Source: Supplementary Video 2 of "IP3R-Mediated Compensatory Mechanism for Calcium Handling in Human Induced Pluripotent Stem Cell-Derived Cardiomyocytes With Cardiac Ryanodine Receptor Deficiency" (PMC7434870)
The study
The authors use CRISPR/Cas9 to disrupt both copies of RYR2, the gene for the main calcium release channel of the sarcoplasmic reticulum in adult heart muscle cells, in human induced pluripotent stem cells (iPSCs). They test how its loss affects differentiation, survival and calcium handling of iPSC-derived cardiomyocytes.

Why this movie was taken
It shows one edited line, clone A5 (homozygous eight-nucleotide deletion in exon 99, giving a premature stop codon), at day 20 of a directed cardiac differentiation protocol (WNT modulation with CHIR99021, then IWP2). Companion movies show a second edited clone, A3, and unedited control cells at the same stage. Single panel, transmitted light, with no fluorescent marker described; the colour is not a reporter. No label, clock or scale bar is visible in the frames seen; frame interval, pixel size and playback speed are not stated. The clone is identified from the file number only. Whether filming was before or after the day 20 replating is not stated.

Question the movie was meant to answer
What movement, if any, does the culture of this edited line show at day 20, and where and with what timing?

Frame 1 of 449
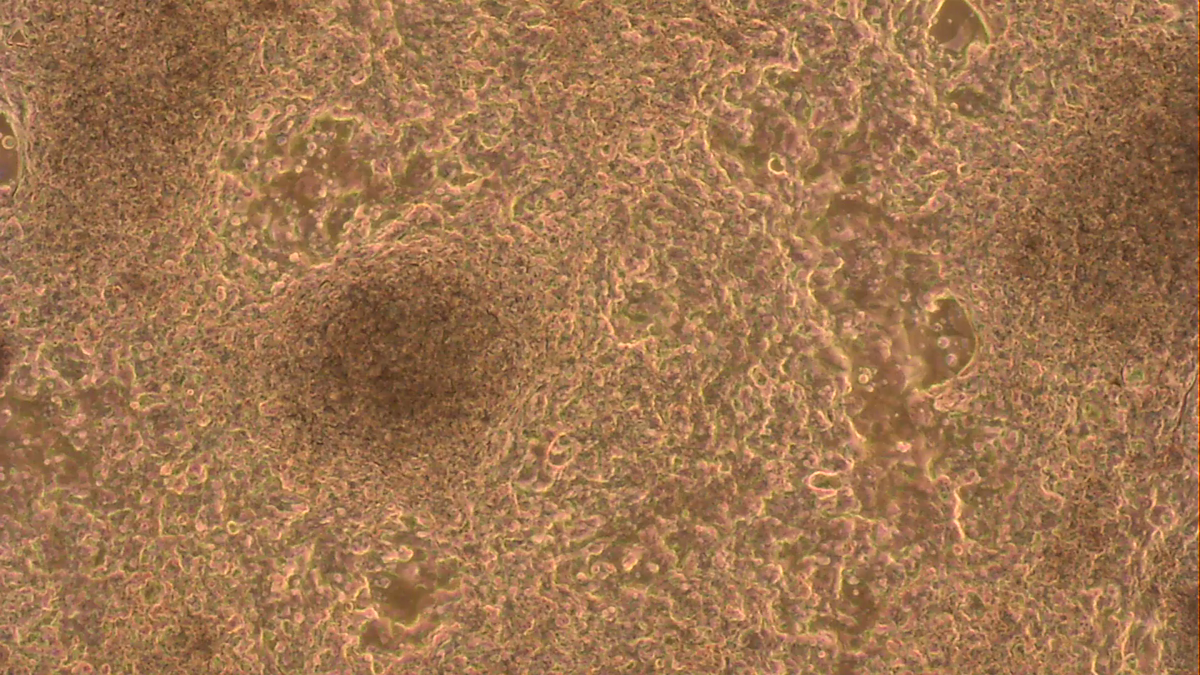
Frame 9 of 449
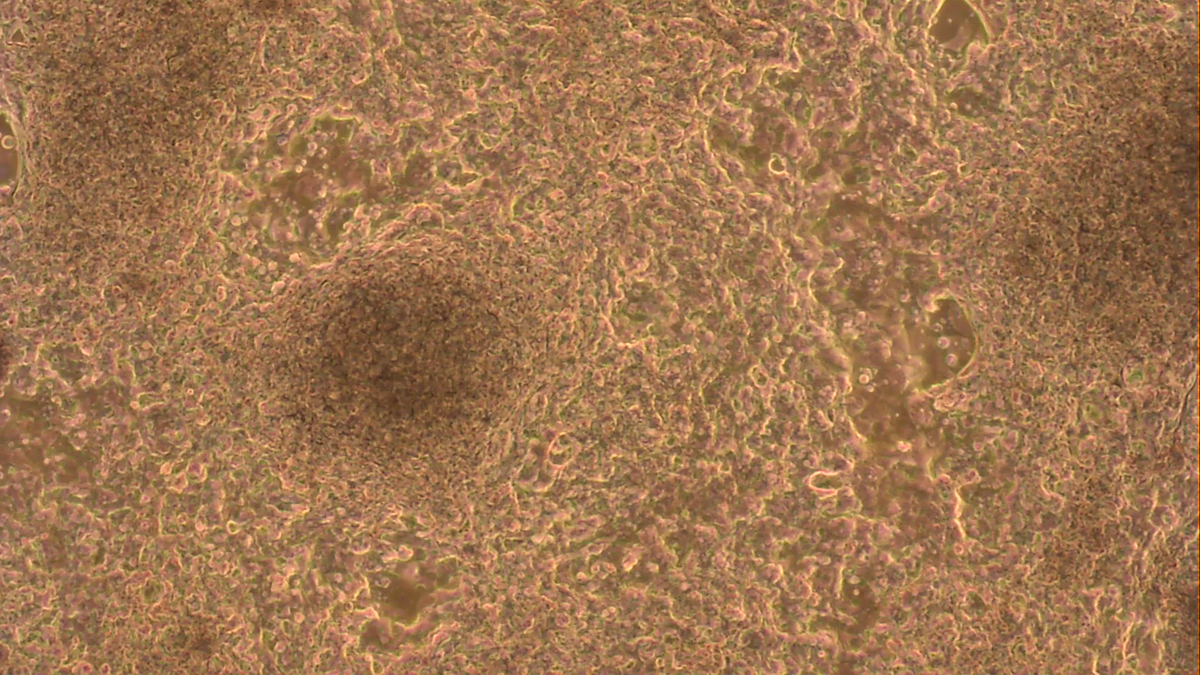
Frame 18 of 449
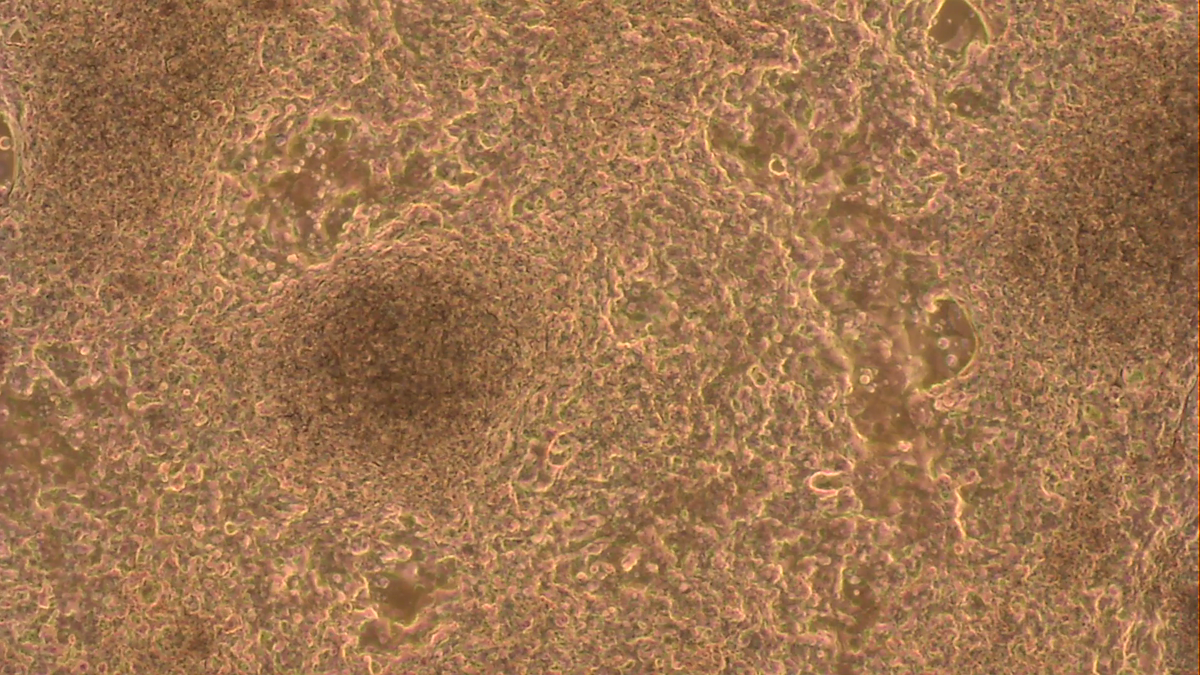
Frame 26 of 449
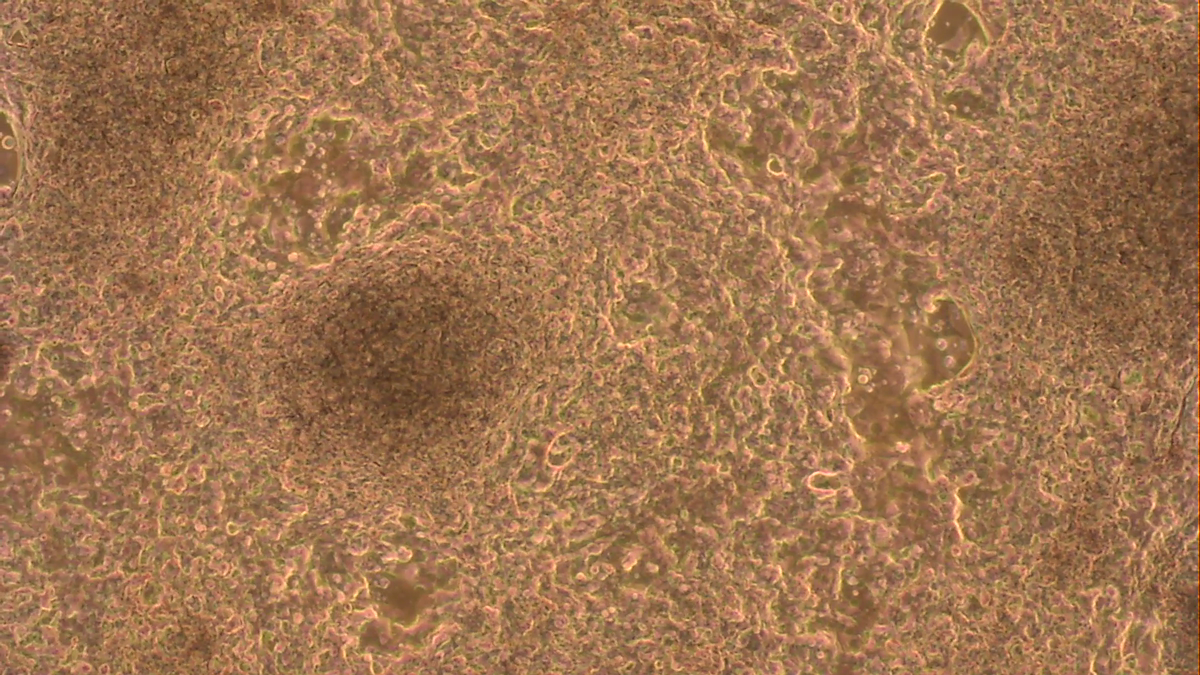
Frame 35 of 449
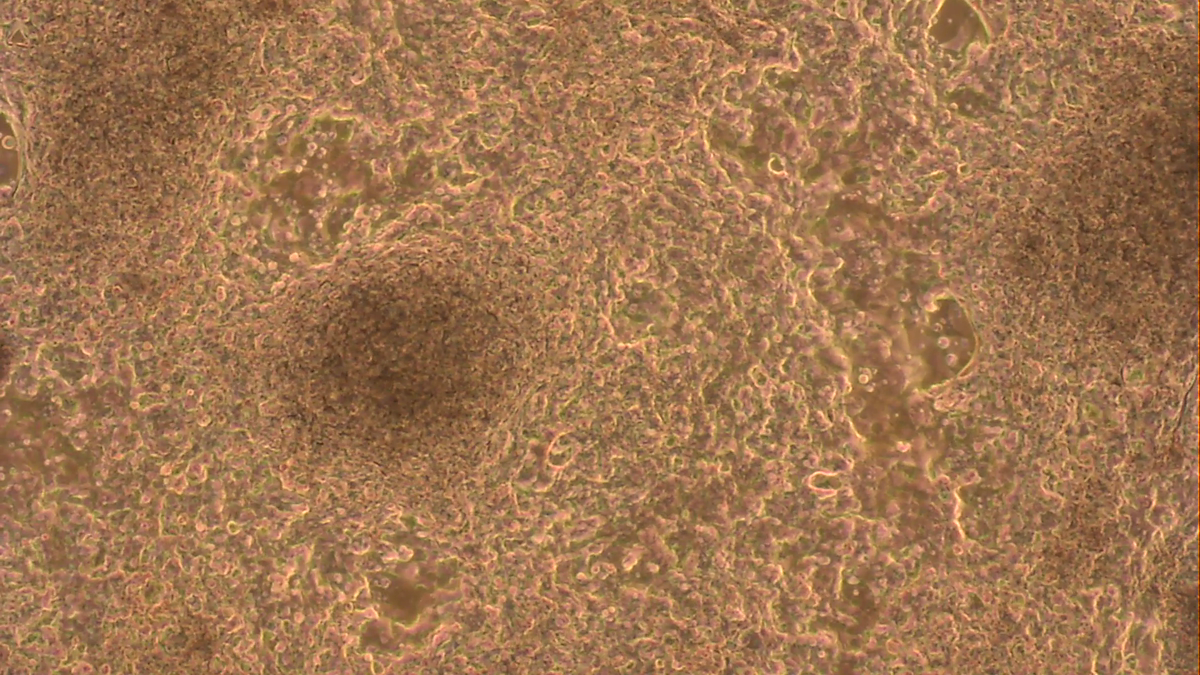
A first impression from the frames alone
A slow early pull starts on both sides together, although the main strokes come one after the other. After the rest near frame 5, the margin creeps outward and the strip's cells edge toward the opposite mass at about the same time. By frame 18 the flank of that mass has shortened by about 1 percent, yet the mass peaks only near frame 26, about seven frames after the margin. A single wave starting at the margin should not activate the far side before it arrives. The same build-up is visible again at frame 449. Each beat may therefore have two mechanical parts: a slow one that is nearly synchronous and a quick one that travels. Possible causes are slow diastolic calcium release or entry in several regions, a wave entering from outside the view at two places, or slow viscoelastic recovery of a prestressed sheet. The first would be notable in cells expected to lack RYR2, because late-diastolic release is usually credited to that channel.

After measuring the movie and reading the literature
Heart-cell sheet deforms slowly before every beat
In one filmed culture of heart cells lacking RYR2, part of the sheet slowly shortens while other parts stretch before the main contraction arrives, in all 13 beats; a second RYR2-lacking culture and the control stay still at that stage, and the movie cannot tell active pulling from passive mechanics.

Does this edited heart-cell sheet begin each beat slowly, on both sides, before the fast contraction crosses it? No calcium, voltage or wider-field recording exists here, so I can test the movement but not its cause.

The movement is there. In 13 of 13 beats the left margin and the right flank and edge creep toward their later stroke during the last six frames before it, while the right peaks 6-7 frames after the left. Onsets are only roughly together: 8 to 8.5 frames before the stroke left of the mound and on the right, but by 13 at the far-left edge.

I must correct my first draft. Its regional strains were computed along the wrong axes. Done properly and checked on a synthetic field, they support the first reader: a band between the cell-poor strip and the right mass loses 1.36% of its area by frame 18, in 13 of 13 beats and in held-out beats, with no change in sharpness before the stroke. The mound stretches at the same time. A broader flank box shortens only 0.05%, and the right edge lengthens, so the shortening is local.

Is it active? Simple recoil should slow down, yet whole-field speed rises before every beat (13 of 13) and the band's shortening accelerates. The motion of the view's edges predicts only a tenth of the band's shortening. But that same uniform elastic model fails equally at the mound, which is plainly being stretched, so uneven stiffness could explain both. The band's shortening slows before the fast beat arrives, and the right-edge creep never builds into its stroke (0 of 13). Deformation of an uneven sheet by tissue contracting elsewhere remains likeliest (0.55); slow active shortening inside the view stays open (about 0.3).

The RYR2 link is not supported. Clone A3, also RYR2-null, shows at most 0.04% pre-stroke strain, like the control (0.045%) and unlike this field (0.89%). With one field per line, rate, density or architecture may be responsible; the claim covers this field only.

The paper uses the movie to show beating. Its single-cell data give slow upstrokes and prolonged calcium transients in both clones, so they do not explain the difference. The nearest paper opened, PMC7511828, reports multi-site contraction and suggests passive stretch in wild-type sheets. What is left is a repeatable slow strain pattern before the stroke.

Wide-field calcium imaging, with and without blebbistatin, would show whether the band is active.

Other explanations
Slow active shortening inside the view, notably in the band: 0.32. For: 94% of the band's shortening (1.36 of 1.44%) is done by tau 4, before the right-hand stroke peaks at 11-11.5; accelerating onset; 13 of 13 beats; not predicted from the edges. Against: band shortening slows from tau -5 and shows almost no fast stroke of its own; right-edge creep does not build into its stroke (faster after tau 0 in 0 of 13 beats, flank 8 of 13, left 13 of 13); A3, also RYR2-null, lacks it; a soft band squeezed by neighbours would look the same.
Second wave entering from outside at right: 0.08; must share the rhythm.
Artefact: 0.05. Codec-spike frames agree, drift 0.0009 px/frame, sharpness flat. Some out-of-plane motion possible, as mound and mass are thick.
Pure recoil alone: unlikely, included above as one component only.

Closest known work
PMC7511828 (passages opened) is nearest: wild-type hiPSC-CM sheets with field potentials and motion vectors. Same: contraction starts at several sites out of electrical order, and passive stretch is suggested. Differs: no slow pre-beat shortening in the passages read, no RYR2 loss. Left as new: a beat-locked slow strain pattern preceding the main stroke, in one RYR2-null field.
PMC6042741 (passages opened): RYR2-null mouse ESC ventricular cells beat using IP3R and mitochondrial calcium; no sheet motion.
PMC10716988 (abstract only): early shortening and rebound stretch in dyssynchronous ventricles.
PMC7434870: source, opened; no motion analysis in what was read.

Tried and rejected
Strains of checks (wrong axes) rejected after a per-beat recount disagreed; replaced by checks. Cold-start tracking jump at frame 225 fixed in a check. Codec, drift and focus artefacts tested and not supported. Whole-sheet translation rejected: regions move differently. Pure recoil rejected as sole cause. Correlation of early strain with stroke strain not used (shared baseline). Creep is not along the stroke everywhere: the all-patch median is -0.04 px. A3 and control plane fits are poor (R2 about 0.25), so they show only near-synchrony. Control movie has near-duplicate frames. Frame rate and pixel size unknown.

